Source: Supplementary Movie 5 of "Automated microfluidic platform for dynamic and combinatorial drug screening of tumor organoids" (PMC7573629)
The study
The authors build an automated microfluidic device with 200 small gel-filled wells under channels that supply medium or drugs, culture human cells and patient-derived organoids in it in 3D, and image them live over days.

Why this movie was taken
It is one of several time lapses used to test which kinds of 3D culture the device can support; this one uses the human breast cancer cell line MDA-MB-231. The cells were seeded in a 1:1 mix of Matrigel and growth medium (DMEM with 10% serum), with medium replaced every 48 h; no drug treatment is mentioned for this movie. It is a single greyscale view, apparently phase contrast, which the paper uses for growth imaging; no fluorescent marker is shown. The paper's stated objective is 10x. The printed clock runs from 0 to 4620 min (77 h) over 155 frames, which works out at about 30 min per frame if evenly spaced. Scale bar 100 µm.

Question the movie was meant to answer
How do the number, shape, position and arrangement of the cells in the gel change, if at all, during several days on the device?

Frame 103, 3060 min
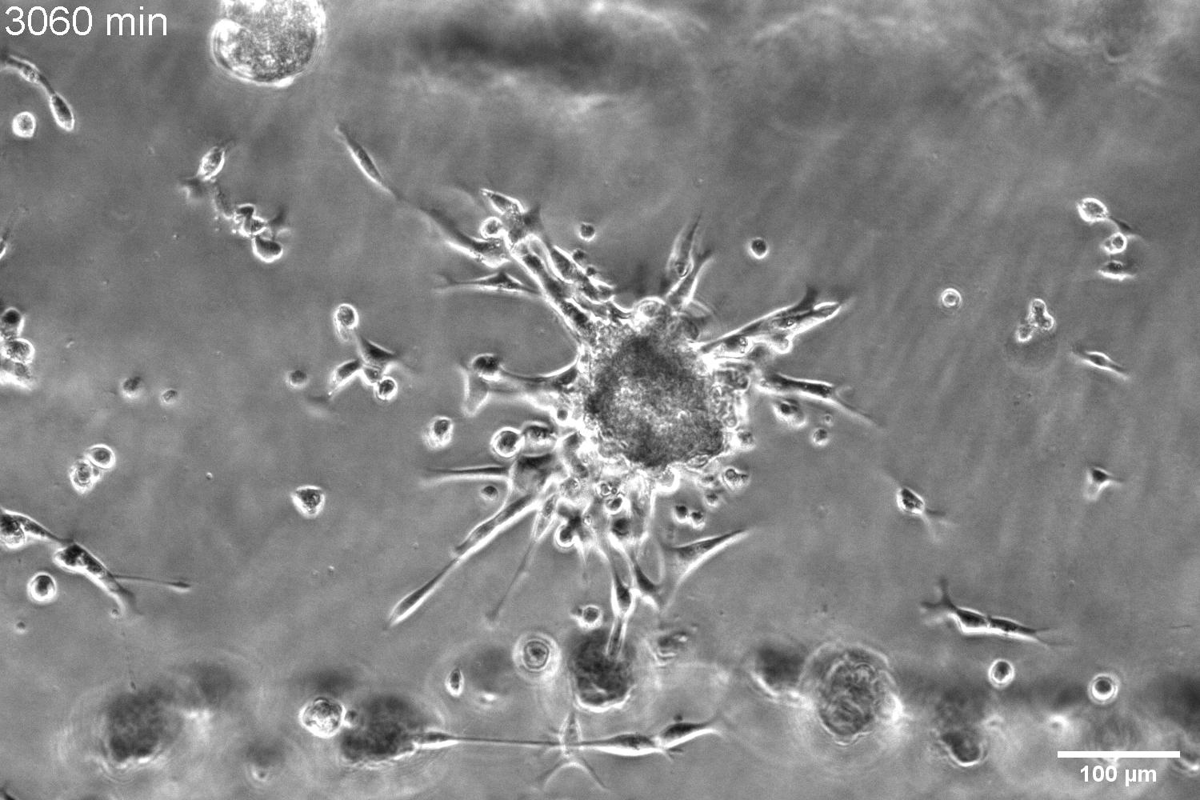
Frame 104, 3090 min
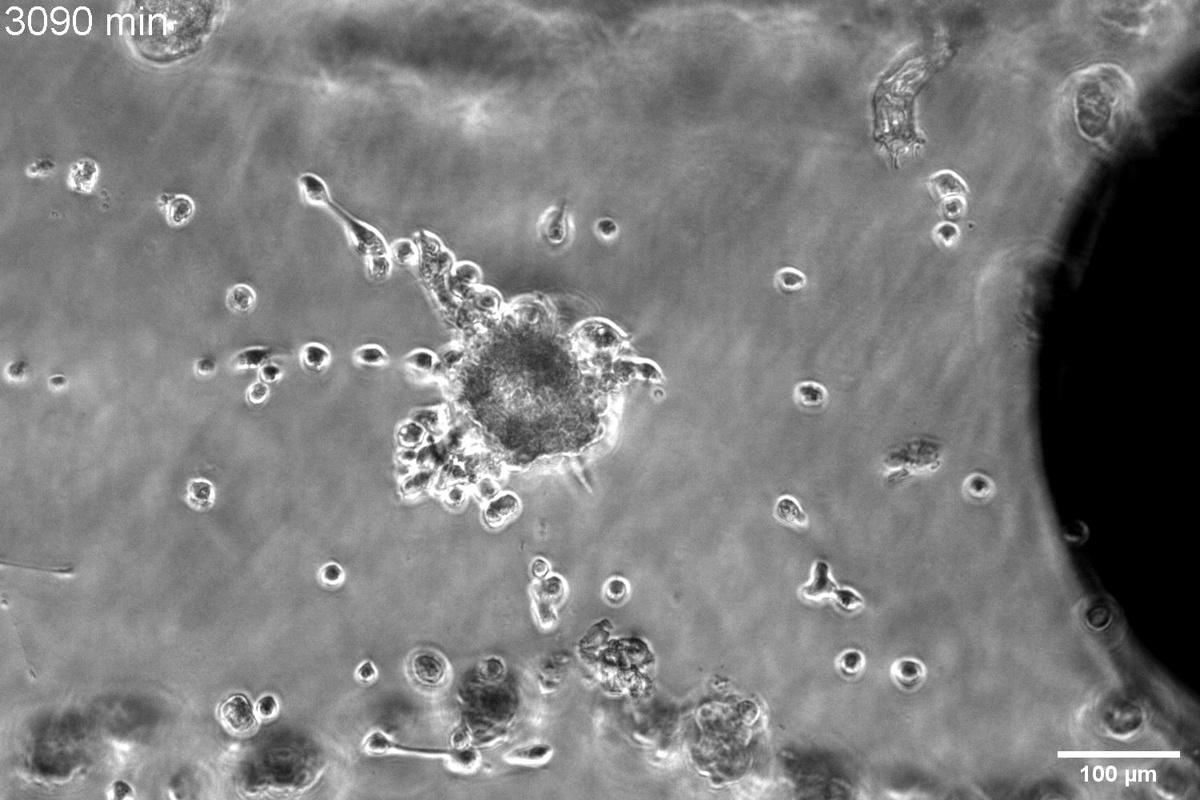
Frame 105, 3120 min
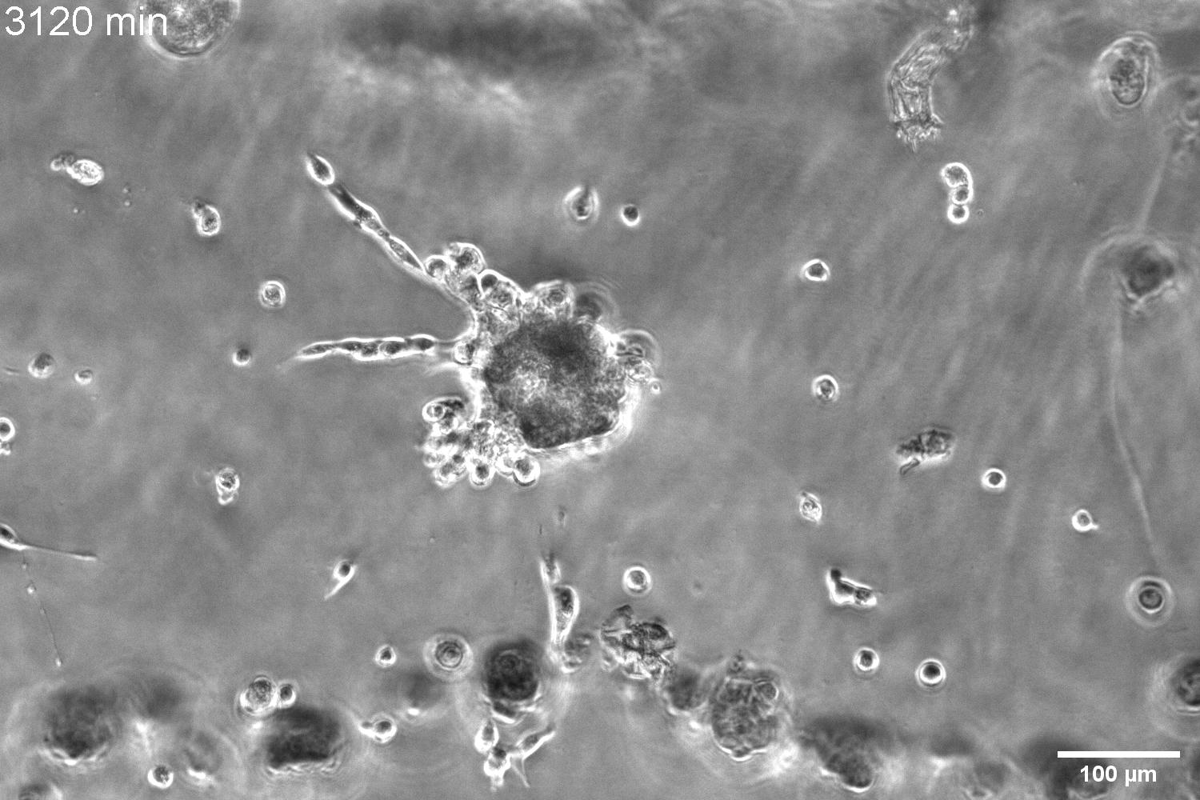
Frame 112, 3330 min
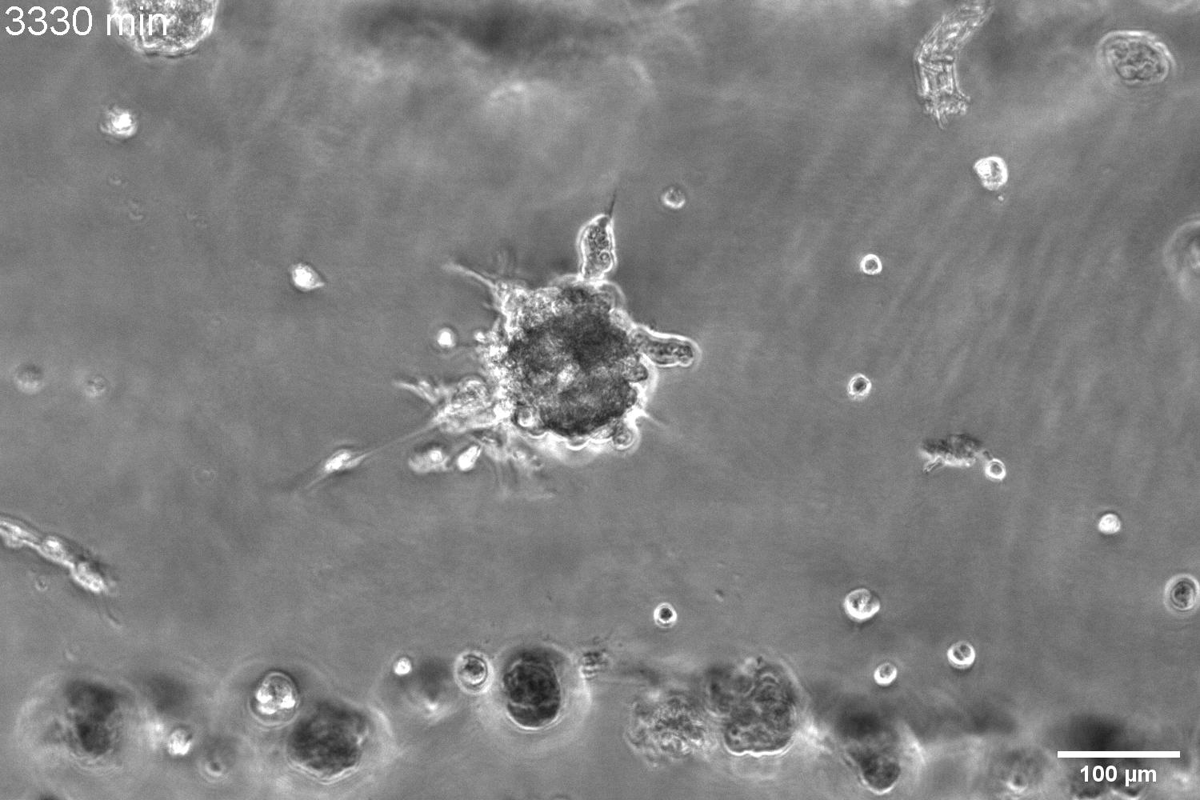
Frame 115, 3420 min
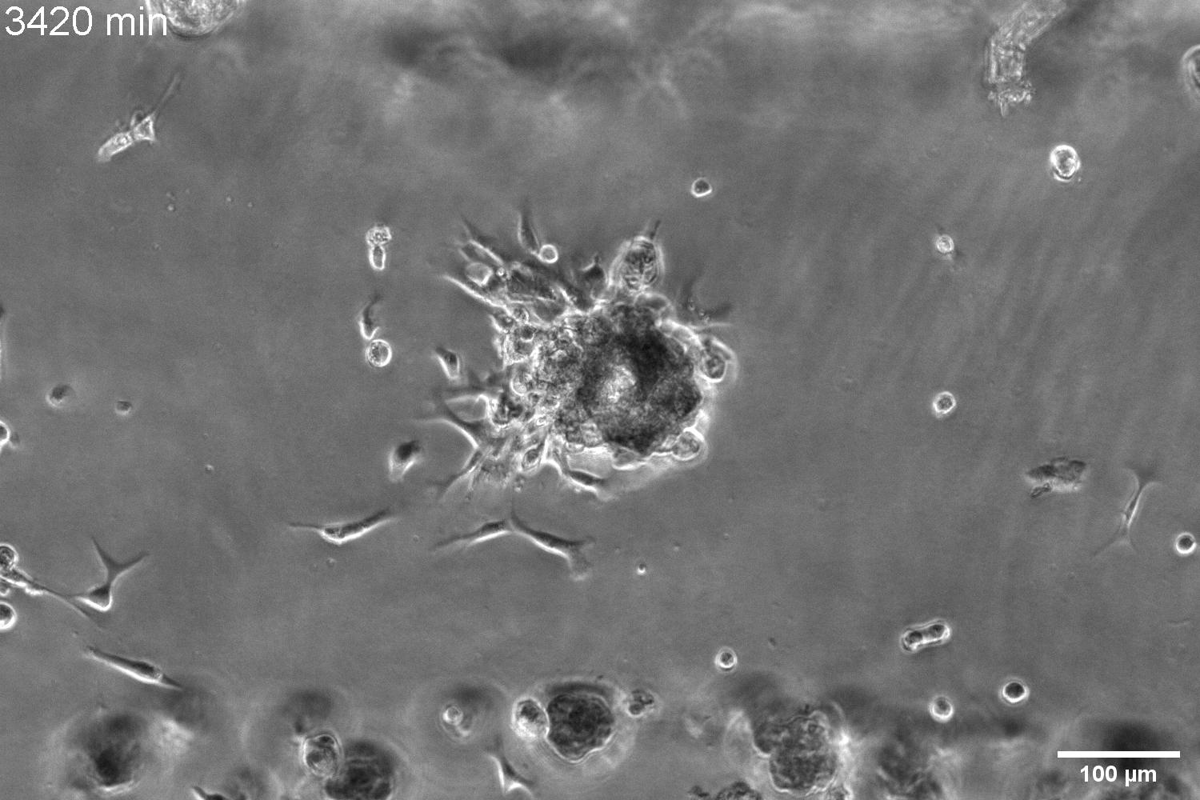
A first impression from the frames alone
The sides facing the bubble and the former lower column stay bare for hours after recovery. Seen: before 3060 min the lower side carries a dense column of strands. After the collapse the lower and right margins are smooth. Invasion returns first on the left (by 3420-3540 min), then on the right from about 3570 min, and on the lower side only by about 3960 min. Inference: the old lower tracks were not simply reused, which weakens the track-reuse idea from the rapid recovery at 3120 min. The delay could reflect local gel damage, loss of the motile cells that had been on that side, or lasting changes in tension near the bubble.

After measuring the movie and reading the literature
Invasion regrows one-sided after a bubble jolts gel
In one breast-cancer cell clump, a bubble and a shift of the gel stripped away most invading cells; new outgrowth restarted about 4 to 5 hours later on the left, but took about 9 hours to return to half its former level on the right and about 19 hours underneath.

First, what is missing. There is one collapse of one aggregate, in one focal plane, with no matrix label and no cell counts. The cause of the uneven regrowth is therefore untested, and the one test that could be run is not significant once neighbouring sectors are allowed for (p 0.06-0.19).

What is seen. This MDA-MB-231 clump had sent strands out on most sides by about 50 h. At 3090 min a bubble fills the right edge for a single frame and the strands collapse. Texture in eight sectors around the core fell to 0.11 or less in five of them: right, lower-right, low, upper-right and up. The left and upper-left kept 0.40-0.47. The surviving left strands went on retracting until about 3270-3300. Regrowth to half of the former level then came at 3330-3450 at up, left, upper-left and lower-left, 3600-3660 at right and upper-right, 3870 at lower-right and 4200 below. Low was last, and right followed left, in six of six threshold settings; lower-right was unstable in one. Blurred strands before frame 97 raise coarse contrast, and the lower field mostly lacks it after the collapse, except in frames 116-118.

Corrections. A thin lower strand exists by about 3720, so 3960 marks several, not the first. The margins were not wholly bare: one lower-right strand is visible at 3180-3330. The top, facing neither bubble nor old column, also became sparse later.

Mechanics. The core jumped about 100 um left without detectable rotation. Its gap to an aggregate on the lower border widened by 17%, later 21-24%. Rounded cells stayed at left and lower-left and few remained below. By eye, the lower field later filled largely from the flanks.

Explanation, inferred. Uneven loss of invading cells is my leading reading, at about 50%. Residual cover ranks with delay (rho -0.75 to -0.88), but the link drops to -0.41 without the two surviving sectors at the strictest level, and to between -0.12 and -0.71 with a later residual. Distance from lower-right does about as well (-0.57 to -0.82), and distance from the bubble nearly so (-0.55 to -0.73). Gel damage therefore remains a serious rival. Track reuse is not tested.

All five main figures and Supplementary Fig. 4b were opened. Only Fig. 4b shows this experiment, and its daily panels skip the collapse. The nearest paper opened, PMC13768457, covers asymmetric invasion of this line without an accident. What is left as new is the order of regrowth after one device failure, so I score it low.

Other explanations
(a) Local gel tear or lasting matrix change on the lower/lower-right side, about 27%. For: the gap stays wider; distance from lower-right ranks delay about as well as residual cover. Against: no tear line visible; cells cross the lower field from about 3720-3900. The aggregate may lie at another depth, so the gap is not a clean strain measurement.
(b) Bubble-side tension or drying, about 10%. For: distance from the bubble direction ranks with delay, rho -0.55 to -0.73. Against: right and upper-right recover before low; up is sparse later; bubble absent from the next frame. Right-side strain not measured: automatic matches there were poor and one was visually wrong.
(c) Chance, leader cells or pre-existing asymmetry, about 10%. For: n = 1; lower-left and upper-left were already dense. Against: low was the second densest sector before.
(d) Focus or view artefact, about 3%. Against: coarse-band control. Limits: single plane, frames 116-118 exception, and a jump at 3360-3390 (strip shift -26,-32 px, correlation 0.20) at the time left regrowth builds up.
(e) Track reuse: untested. Lower tracks could be torn, displaced or without cells, so non-reuse there does not weaken the idea.

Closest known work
Nearest opened: PMC13768457 (passages): MDA-MB-231 spheroids in basement-membrane extract; it cites asymmetric and unidirectional invasion and shows focal-plane differences. Same: cell line, similar matrix, asymmetric invasion. Differs: no accident, no loss and regrowth. Left as new: only the sector-by-sector order of regrowth after one accidental collapse, n = 1.
PMC10670461 (opened, passages): fluid flow and air bubbles contribute to detachment of thyroid cancer cells. Differs: 2D, no regrowth by sector.
PMC9091308 (opened, passages): MCF10CA cells follow hyaluronan/vesicle trails; relevant to track reuse only.
PMC13308101 (opened, passages, preprint): cyclic stretch suppresses spheroid invasion; repeated stretch, other cells.
PMC4499882 (opened, one irrelevant passage): abstract says tension drives collective migration.
Not opened, search listing only: PMC10729874, PMC10350096, PMC5460265. Eight-search limit aside, 7 title/abstract searches found no matching report; that is weak evidence of absence.

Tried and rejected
Core rotation carrying the lower side leftward: best 0 degrees for 103-104 and 6 for 103-105, rejected. Pre-collapse cover as predictor: rho +0.19 to -0.46, not supported. Out-of-focus strands: unlikely but not excluded. The first residual-cover correlation (rho -0.95) was set aside as partly circular; the repeat is weaker and cannot be told apart from plain lower-right geometry. Right-side strain: discarded for bad matches. Automatic core centre at frame 104 in a check was off, so its sector values there are not used. A check gave no output and was rerun as a check.

